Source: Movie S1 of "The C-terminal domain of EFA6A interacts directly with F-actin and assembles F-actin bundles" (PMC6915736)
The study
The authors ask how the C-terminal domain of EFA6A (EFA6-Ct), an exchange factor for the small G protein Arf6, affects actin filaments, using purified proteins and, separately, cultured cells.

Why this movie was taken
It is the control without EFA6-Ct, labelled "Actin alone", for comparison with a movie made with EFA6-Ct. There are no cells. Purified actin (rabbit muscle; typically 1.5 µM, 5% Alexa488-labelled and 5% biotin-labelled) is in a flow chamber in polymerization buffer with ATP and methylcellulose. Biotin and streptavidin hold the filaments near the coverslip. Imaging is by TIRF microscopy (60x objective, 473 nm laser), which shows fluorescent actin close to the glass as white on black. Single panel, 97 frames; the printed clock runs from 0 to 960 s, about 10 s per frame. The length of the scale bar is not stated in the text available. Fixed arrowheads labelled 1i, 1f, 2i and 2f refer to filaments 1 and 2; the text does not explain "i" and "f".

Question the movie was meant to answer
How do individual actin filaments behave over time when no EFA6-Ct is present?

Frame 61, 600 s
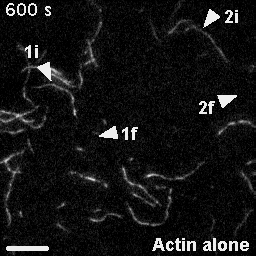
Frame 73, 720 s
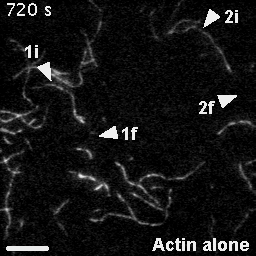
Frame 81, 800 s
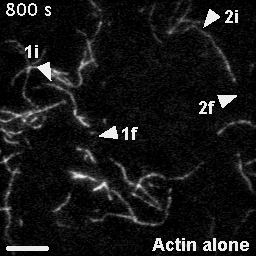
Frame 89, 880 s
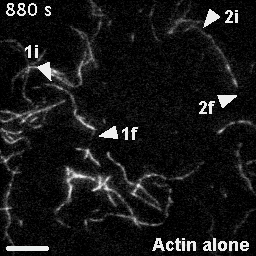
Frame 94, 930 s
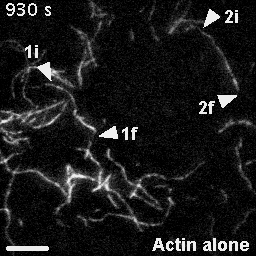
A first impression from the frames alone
Marked filament 1 may become a doublet, so its late tip may not belong to the original filament. Seen: the tip looks locally bright by about 570-630 s, forked or thickened at 680-740 s, and then a short stub remains at the kink while everything beyond it is clearly brighter than the older shaft. The brightness changes abruptly at the kink instead of fading gradually along the filament. Inference: a second filament landed or nucleated near the tip and the two extend together, or the second one overtook the first. If so, the final segment measured between 1i and 1f mixes two filaments. Bleaching of the older shaft could also contribute, but would not by itself explain the fork and stub.

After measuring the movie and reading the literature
Control filament's tip forks; doublet beyond it unproven
In one of two marked actin filaments of the control movie a short side-stub appears near the growing end within about 30 seconds and then stays put, so a second filament probably touched it there, but whether the bright end beyond is one filament or two cannot be settled from this movie.

The first reader suspected that filament 1, a marked control filament growing without EFA6-Ct, becomes a doublet near its tip. The decisive tests, two-colour labelling or a depth measurement, cannot be run on this movie.

The fork is real, as one event in one of two marked filaments here and none of two in Movie S2. Until frame 67 there is one tip just past a sharp kink. Within about three frames a second limb appears beside it. One limb, the stub, stays put while the other grows to 1f; they are separate peaks in 26 of 28 frames. A growing end would have moved about 22 pixels while the stub did not move, so a flicking tip is unlikely. I infer that a second short filament probably landed on, or was drawn down beside, filament 1. Landing was not seen, and a folded or snagged filament remains possible.

The brightness argument is weaker than claimed. The growing end is about twice the old shaft, but the step begins about seven pixels before the kink, in a stretch already bright some 14 frames before the fork. Spot, stub and limb have similar brightness, the limb slightly higher. Among five measured stretches without a fork, three have a patch more than twice their lower-quartile brightness, including filament 2. Closeness to the glass or uneven labelling could explain this; neither was measured. Bleaching does not fit, because the shaft does not fade steadily.

One measurement goes the other way. If a second tip trails the first, each newly reached point should brighten again. That ratio is 1.20 [1.01-1.29] beyond the fork and 1.29 beyond the stub, against 0.95 before it and 1.07 in filament 2. A synthetic second filament trailing by two to three frames would give 1.15-1.24, and one exactly in register would be invisible. Only eight and three overlapping positions support the raised values. A close-running doublet is therefore possible, about 35%; a tip trailing by four frames or more is disfavoured.

The leading front passes the fork without a clear jump: 0.75 pixels per frame earlier, 0.85-0.88 later, and 0.87 in filament 2. Tip identity is uncertain, but a rate measured through the fork changes little. The paper's control kymograph is filament 2, so that panel is untouched.

Methylcellulose bundles actin from 0.2% (PMC2443286), below the 0.4-0.8% used here, and avoiding overlaps is existing practice. Verdict: a real fork, probably a second filament, an undecided doublet, and an ordinary assay event.

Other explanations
1) Two filaments extending together to 1f (first reader), 35%. For: ratio near 2; in-place gain at frames 67-70; raised lagging-front ratio; methylcellulose bundles actin. Against: the same ratio in the pre-fork spot and in unforked filaments; no second tip seen. A lag of 4 frames or more would give at least 1.39 and is disfavoured; lags of 0-3 frames are not excluded.
2) Filament 1 stalled as the stub and a second filament took over the tip, about 20% (overlaps the best explanation and rival 1). For: the stub does not grow; the paper counts about 10% of control ends as paused (Fig 3C). Against: no clear delay in the leading front.
3) One filament folded or caught at a tether, about 15%. For: sharp kink, biotin tethers. Against: a very tight bend and a new fixed limb within 30 s.
4) Flicking tip, about 5%. Against: two fixed limbs in 26 of 28 frames.
5) Bleaching of the old shaft, under 5%. Against: no steady decline.
6) Focus or display, under 5% as sole cause: sharpness varies but the shaft did not double with the tip.

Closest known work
Nearest: PMC2443286 (opened): methylcellulose at or above 0.2% bundles actin without a crosslinker, at 9.5 uM actin. Same: actin alone plus methylcellulose. Differs: dense gels, not one growing tip; lower actin here. Left as new: only one example in this control movie.
PMC10924227 (opened): overlaps complicate tracking; bundling raises intensity along filaments. Differs: fascin, software. 
PMC10216264 (opened): elongation analysed only until filaments overlap. Same precaution; differs: other crowders. 
PMC12305204 (abstract only): mottled intensity along single filaments from uneven phalloidin label. Differs: label type.

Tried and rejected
The first form of the lagging-front test gave 1.15 beyond the fork, which I had read as no second front; the synthetic control and recount show it cannot exclude a short lag, so that claim is withdrawn. The threshold tip tracker failed late, replaced by step arrivals. The first lower-left path was misplaced and was redone. The search for abrupt landings mixes growth, motion and landing and is used only for examples. Two-peak fits before the fork gave no meaningful second limb. Bleaching and saturation rejected. Signal beyond the stub late in the movie coincides with diffuse glow and was not interpreted. Not possible here: two-colour labelling, depth measurement, stub polarity.

